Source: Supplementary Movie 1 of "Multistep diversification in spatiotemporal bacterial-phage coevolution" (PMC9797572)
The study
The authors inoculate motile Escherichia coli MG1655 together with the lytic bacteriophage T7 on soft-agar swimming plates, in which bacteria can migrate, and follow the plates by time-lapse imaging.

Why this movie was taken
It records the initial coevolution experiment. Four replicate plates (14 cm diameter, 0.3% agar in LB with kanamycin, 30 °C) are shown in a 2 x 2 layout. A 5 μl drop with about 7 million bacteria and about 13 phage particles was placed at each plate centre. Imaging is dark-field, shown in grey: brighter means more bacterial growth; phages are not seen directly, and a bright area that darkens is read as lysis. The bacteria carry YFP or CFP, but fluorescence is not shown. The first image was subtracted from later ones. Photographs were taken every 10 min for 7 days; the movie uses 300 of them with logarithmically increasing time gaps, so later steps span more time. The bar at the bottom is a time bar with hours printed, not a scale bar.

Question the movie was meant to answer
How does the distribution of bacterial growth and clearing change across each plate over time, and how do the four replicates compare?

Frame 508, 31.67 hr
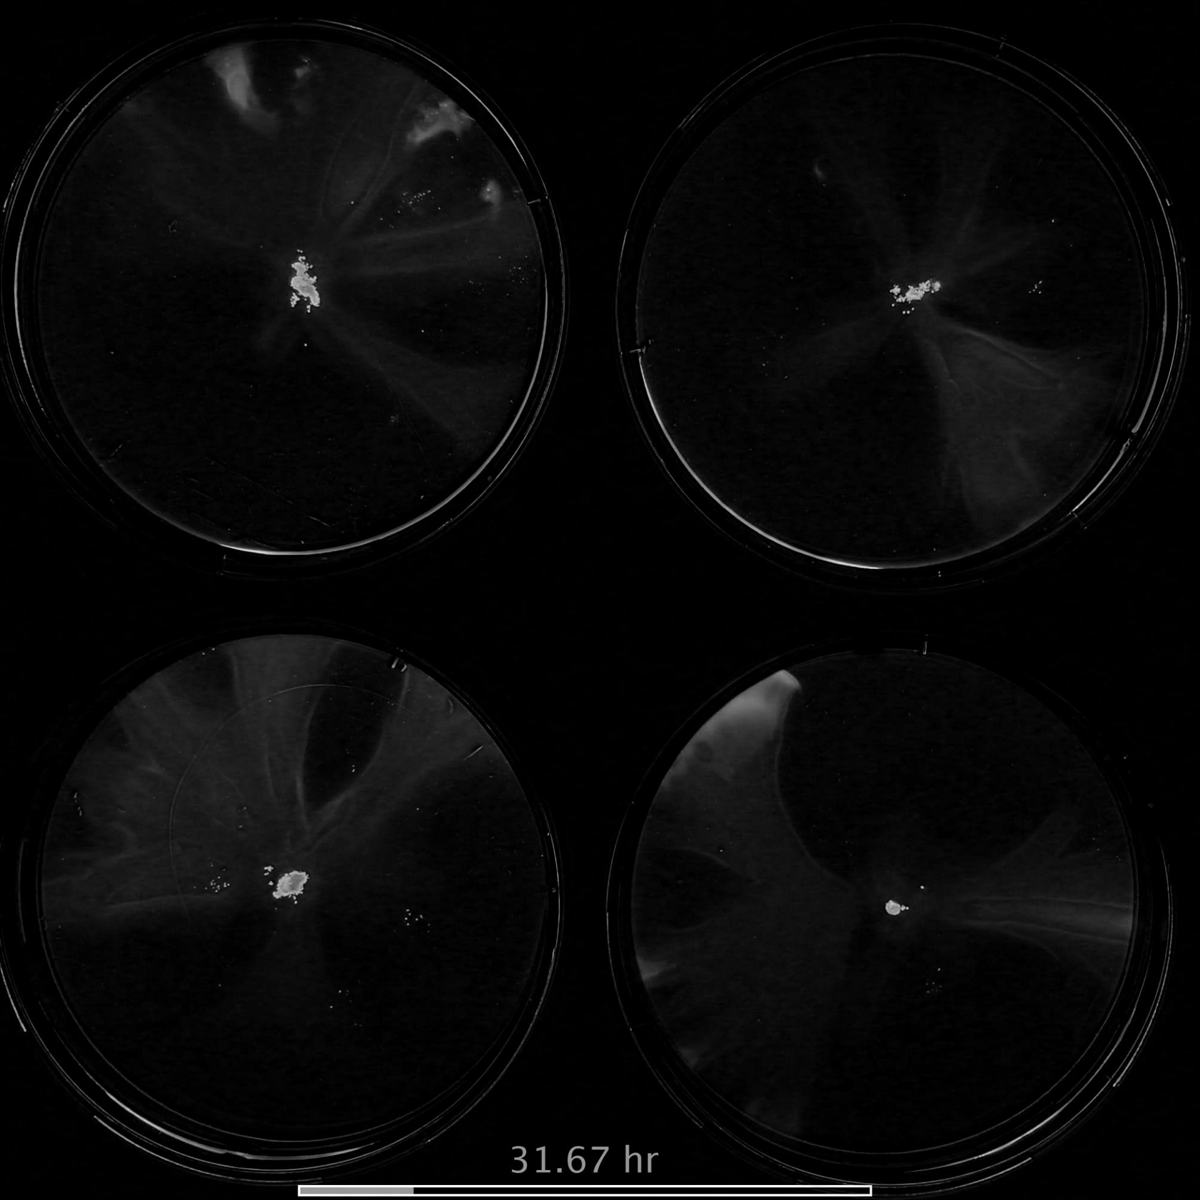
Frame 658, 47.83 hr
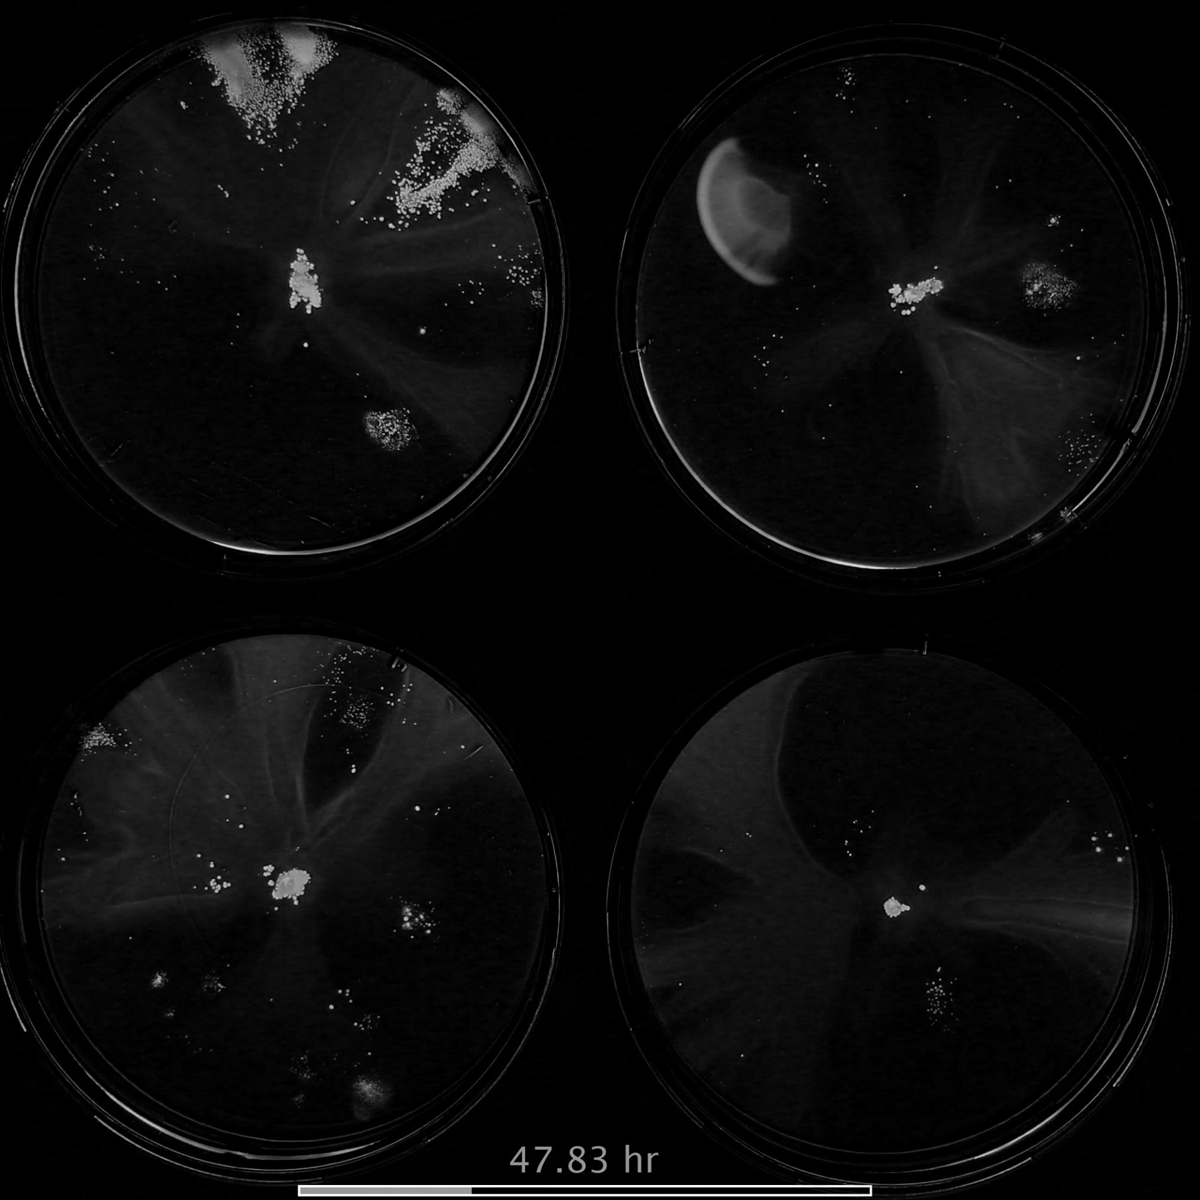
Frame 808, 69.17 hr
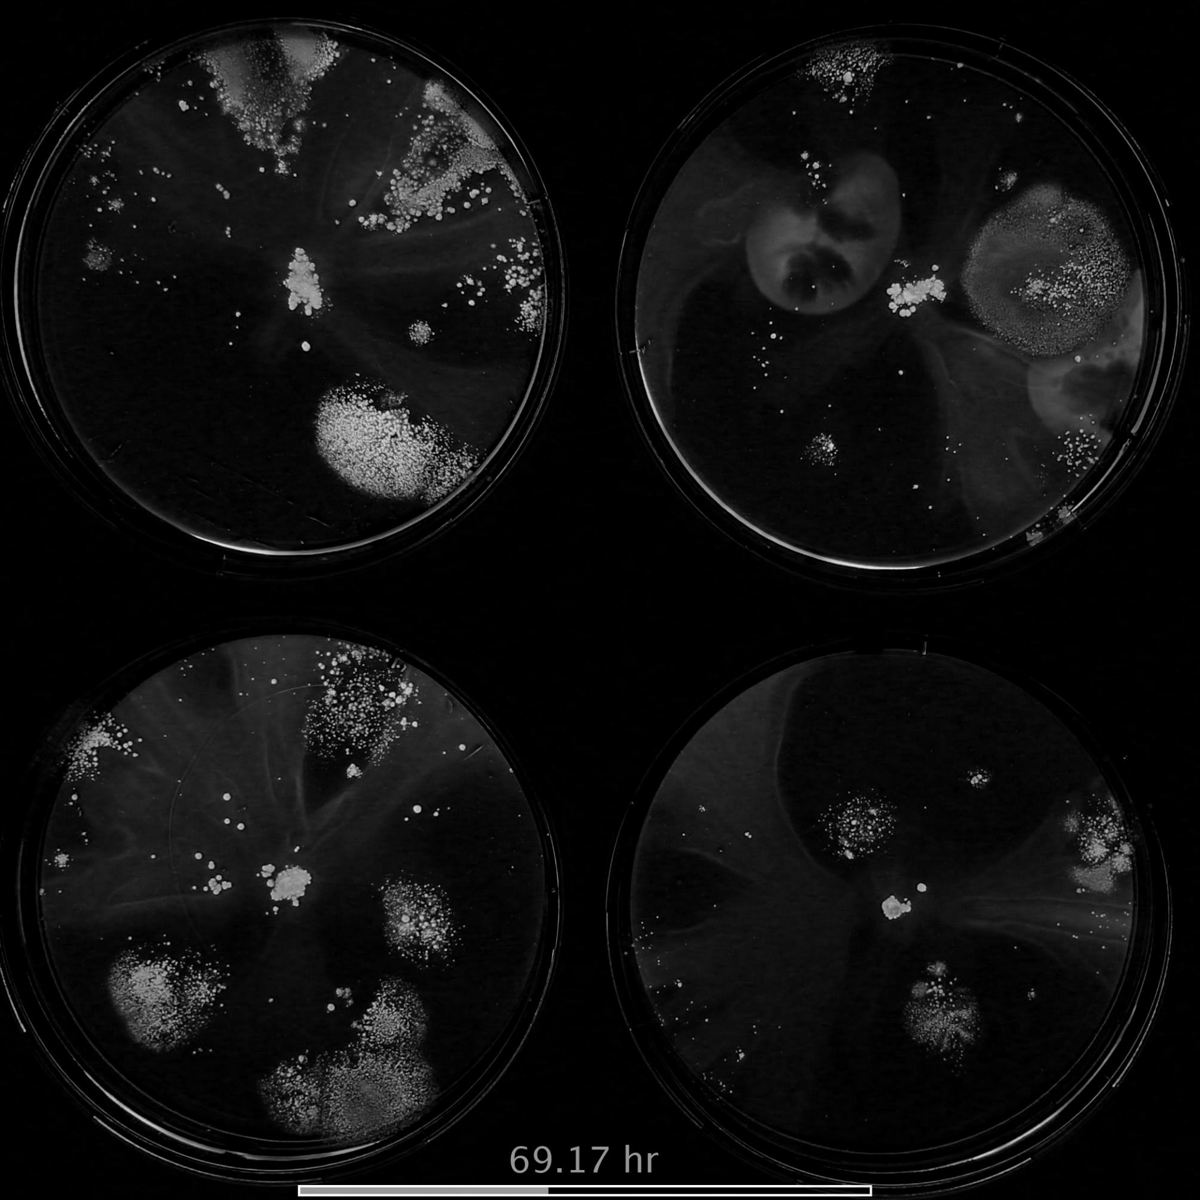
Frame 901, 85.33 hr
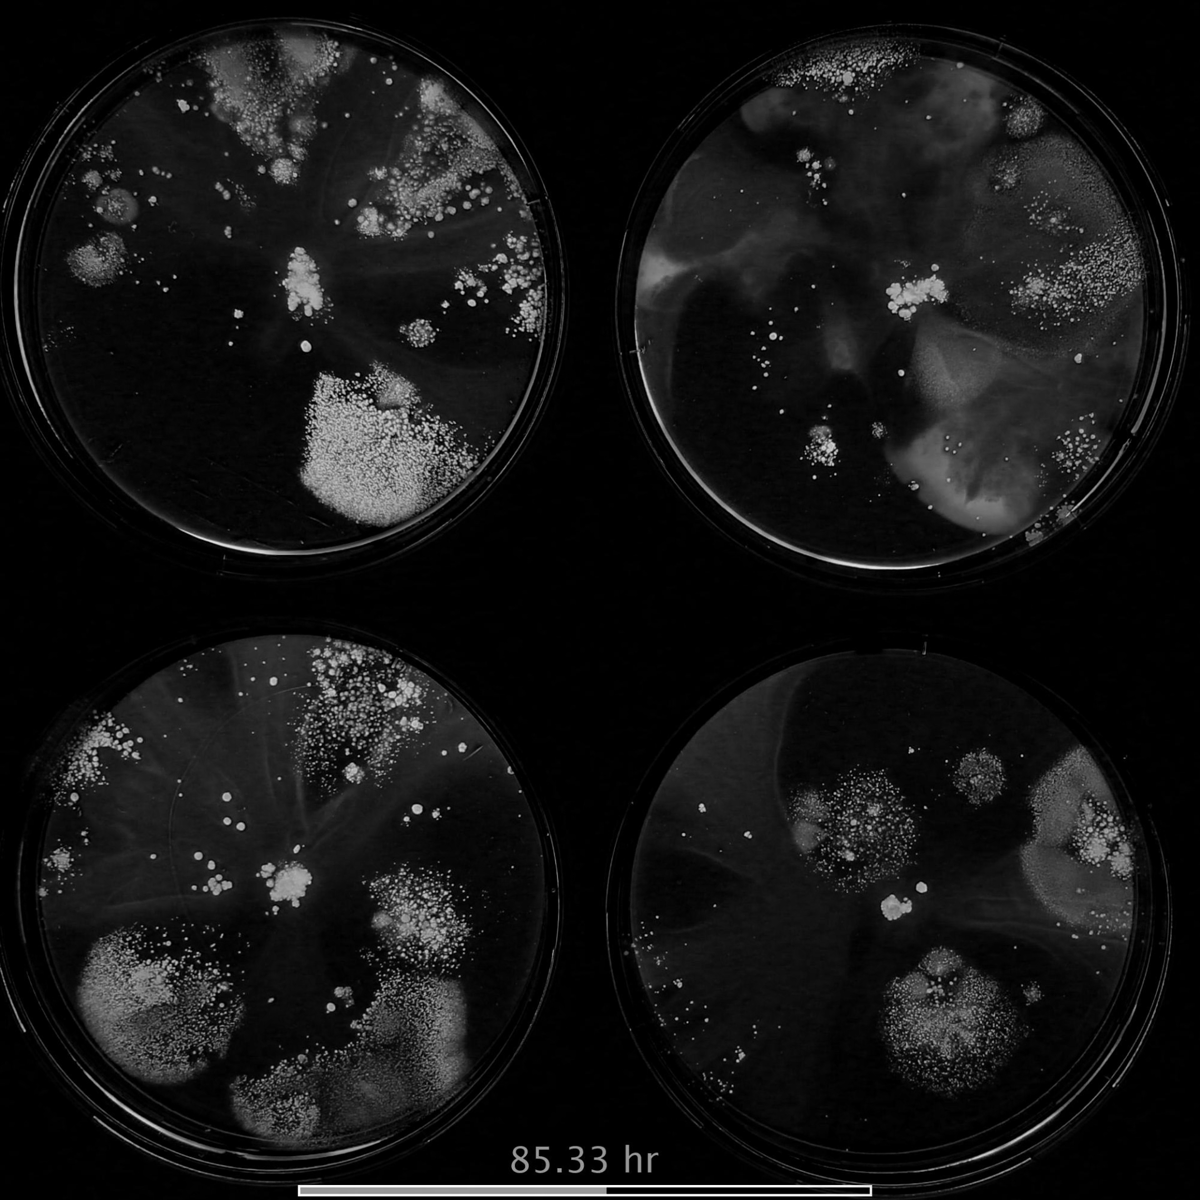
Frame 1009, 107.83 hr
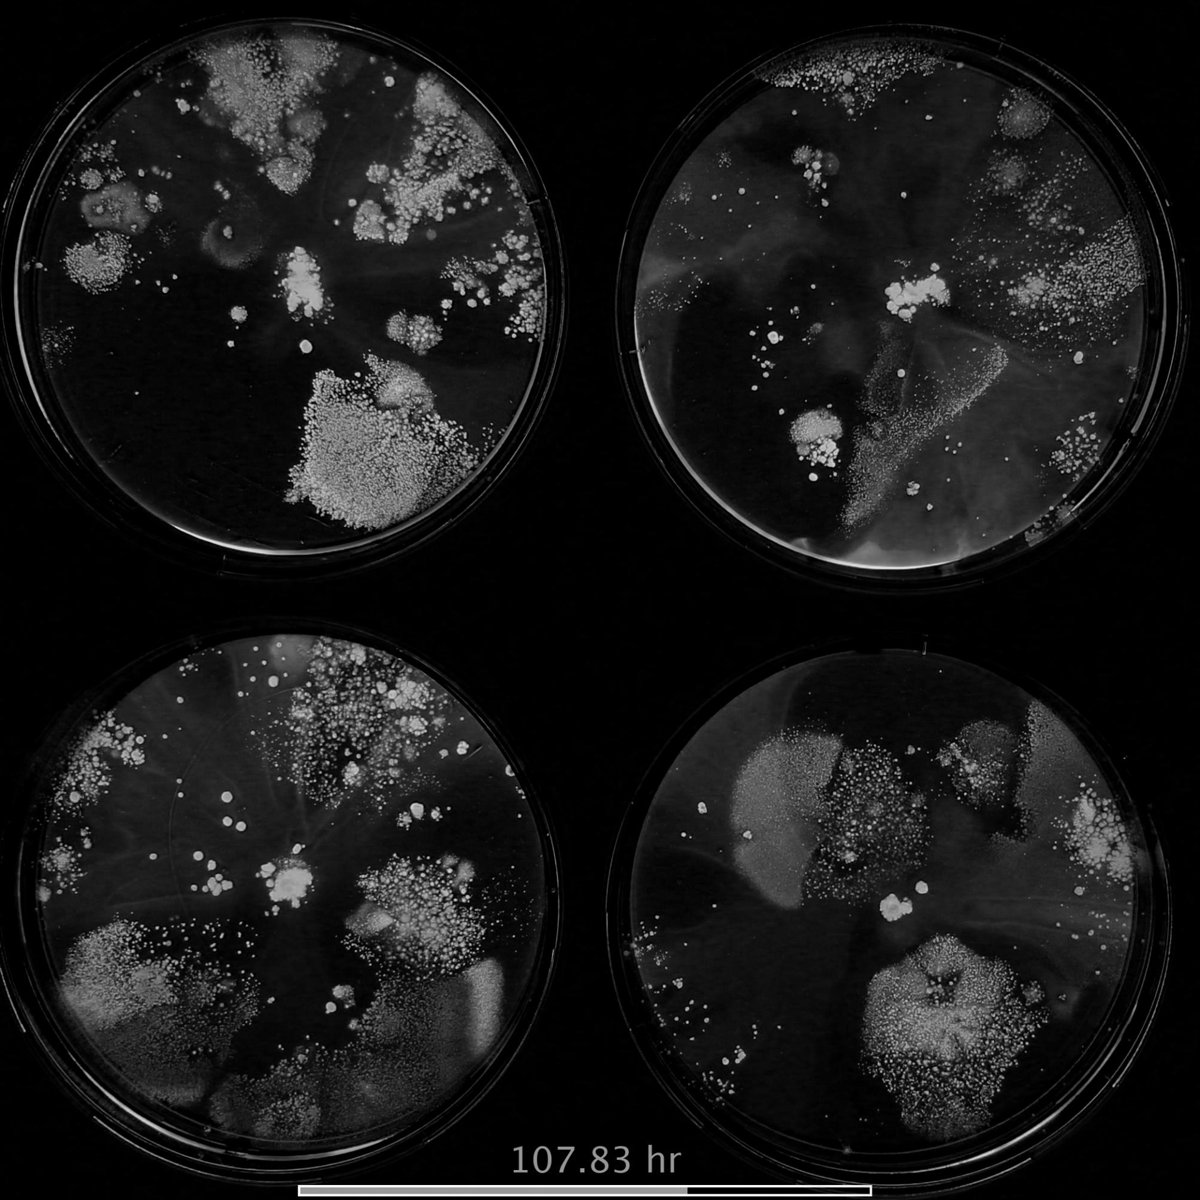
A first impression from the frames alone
Fast, lysis-prone swarms reappear in ground cleared long before, as if survivors keep releasing susceptible swimmers. Seen: after about a day without swarms near the centre, a smooth fast patch arises beside the central clump at about 61-65 hr, develops round dark holes by 69-71 hr, and fragments by 77 hr. Another arises by the wall and also becomes ragged. Established: T7 resistance can involve altered lipopolysaccharide, and such changes can revert or be suppressed. Inference: resistant slow colonies may repeatedly generate motile, phage-sensitive revertants (leaky resistance), which would sustain the phage and create repeated boom and collapse. Sheltered susceptible cells that were never infected are the main alternative.

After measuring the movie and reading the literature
Late bacterial swarms regrow and are cleared again
On one plate of swimming bacteria mixed with a bacteria-killing virus, two smooth swarms broke out at about 60 hours, each in or near ground used by earlier swarms, and soon darkened in patches, but the movie does not show whether resistant colonies released virus-sensitive offspring.

What cannot be tested comes first: nobody sampled cells or phage at 60-80 h, so the movie cannot say whether the late swimmers were sensitive, resistant or revertant, and darkening is read as lysis rather than shown to be.

Both late swarms on the upper-right plate are real (2 of 2). A wall swarm appears at about 59-60 h and an inner one at 61-62 h. The inner swarm grows from about 150 to 1,280 mm2 between 63 and 69 h, with dark holes from about 66 h behind a rim that keeps moving. Growth followed by loss of half the gain occurs on 8 of 8 plates with phage and, apart from at most 0.1% of sites, on 0 of 4 without, though the control lasts 33 h.

The first description needs correcting. The inner swarm starts as three spots 20-25 mm from the central clump. The plate was not quiet: an earlier swarm, begun beside a chain of small colonies, occupied the left side from about 39 to 60 h. Two of three spots lie in its footprint at the usual threshold, one of three at stricter ones; about a quarter of the later area had never been brightly occupied. The fronts run at 2.0-2.7 mm/h, about half the no-phage speed.

I favour regrowth of survivors into leftover nutrient, then lysis, at about 60%. Evidence is modest: the spots' nearness to the earlier swarm's edge is not significant (p = 0.08-0.12). Leaky resistance predicts origins at resistant colonies; the three spots are no closer to visible colonies than chance (p = 0.39-0.80), and no endpoint isolate groups with the ancestor. Three origins give little power, endpoint isolates are biased, and tiny colonies would be missed, so this lowers the idea without excluding it. New resistance followed by phage adaptation, the authors' general view, remains a serious rival. The colour-label test cannot be used, because YFP dominated from the start.

The paper already shows the event: Fig. 1b uses this plate, with the holed swarm at 3.0 days, and the text and Supplementary Fig. 3 count growth-lysis cycles. It does not trace origins or propose reversion as their source. Leaky resistance is known for phage lambda in liquid, and a swim-plate study with T7 cites patchy resistant regrowth into lysed ground.

Verdict: a genuine part of the paper's main result, mechanism undecided.

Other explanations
1. Leaky resistance, resistant colonies shedding sensitive swimmers: about 10%. For: the earlier swarm began beside a small chain of colonies, the later spots arose in the same quarter; the wall origin is 2.8 mm from a speck. Against: the three spots lie 2.8, 7.8 and 4.8-7.3 mm from visible colonies, no nearer than random points at any of four thresholds (p = 0.39-0.80); specks are dense near the wall, so 2.8 mm there means little. In Fig. 2 no evolved isolate groups with the ancestor, but those are endpoint samples. Tiny colonies may be invisible.
2. New mutants resistant to the local phage, then overcome by an evolved phage: about 25%, the authors' general reading. For: resistance and host-range classes in Fig. 2; fronts slower than no-phage plates; resistant regrowth into lysed ground is cited for swim plates in PMC13685945. Against: slower fronts may also come from depleted or firmer medium; not sampled in time.
3. Dispersal or starvation rather than lysis: about 3%. Against: discrete holes behind a moving front; 0 of 4 no-phage plates collapse, though only to 33 h.
4. Contamination: about 2%; the authors report none. Frame or display artefact: rejected.
The YFP/CFP test is not usable: the authors say YFP dominated at the start and the ratio was not used.

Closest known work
PMC9797572 (opened), nearest: same movie; shows this swarm and reports recurrent growth and lysis. Left as new: only the description that the inner swarm has three separate origins away from the central clump; no mechanism.
PMC13685945 (opened, passages): T7 with swimming E. coli in soft agar, phage carried with migrating fronts at about 5 mm/h; it cites earlier work in which resistant mutants patchily colonise previously lysed ground. Differs: sensitive continuous fronts, evolution deliberately set aside, no late re-swarming followed. The earlier cited work was searched for and not found in the open set.
PMC6112682 (opened, passages): leaky resistance maintains virulent lambda in E. coli; same idea as the first reader's, but another phage and liquid serial transfer.
PMC8509860 and PMC7311319 (abstracts only, not opened): survival of susceptible cells among phage in structured settings.
PMC12873837/PMC13674483 (abstracts only, not opened): E. coli fronts migrating through T4 without necessarily needing resistance.

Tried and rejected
Central clump as origin: rejected by position. Association of the three spots with visible colonies: none (p = 0.39-0.80 at four thresholds). Association with the earlier swarm's edge: not significant (p = 0.08-0.12 at four thresholds; three points, little power). A fourth detected component at (893,305) is the growing clump and was discarded. Westward and first-wave south-east speed fits hit ghost edges or the rim and were dropped. Automatic hole counts miss holes open to the edge; traces at three hand-chosen hole centres were used instead. My first statement that the continual movie lacks repeats was too strong: collapse is measurable on all four of its plates, though no hole-ridden re-swarm was seen. The first trace script returned nothing and was rerun as a check.

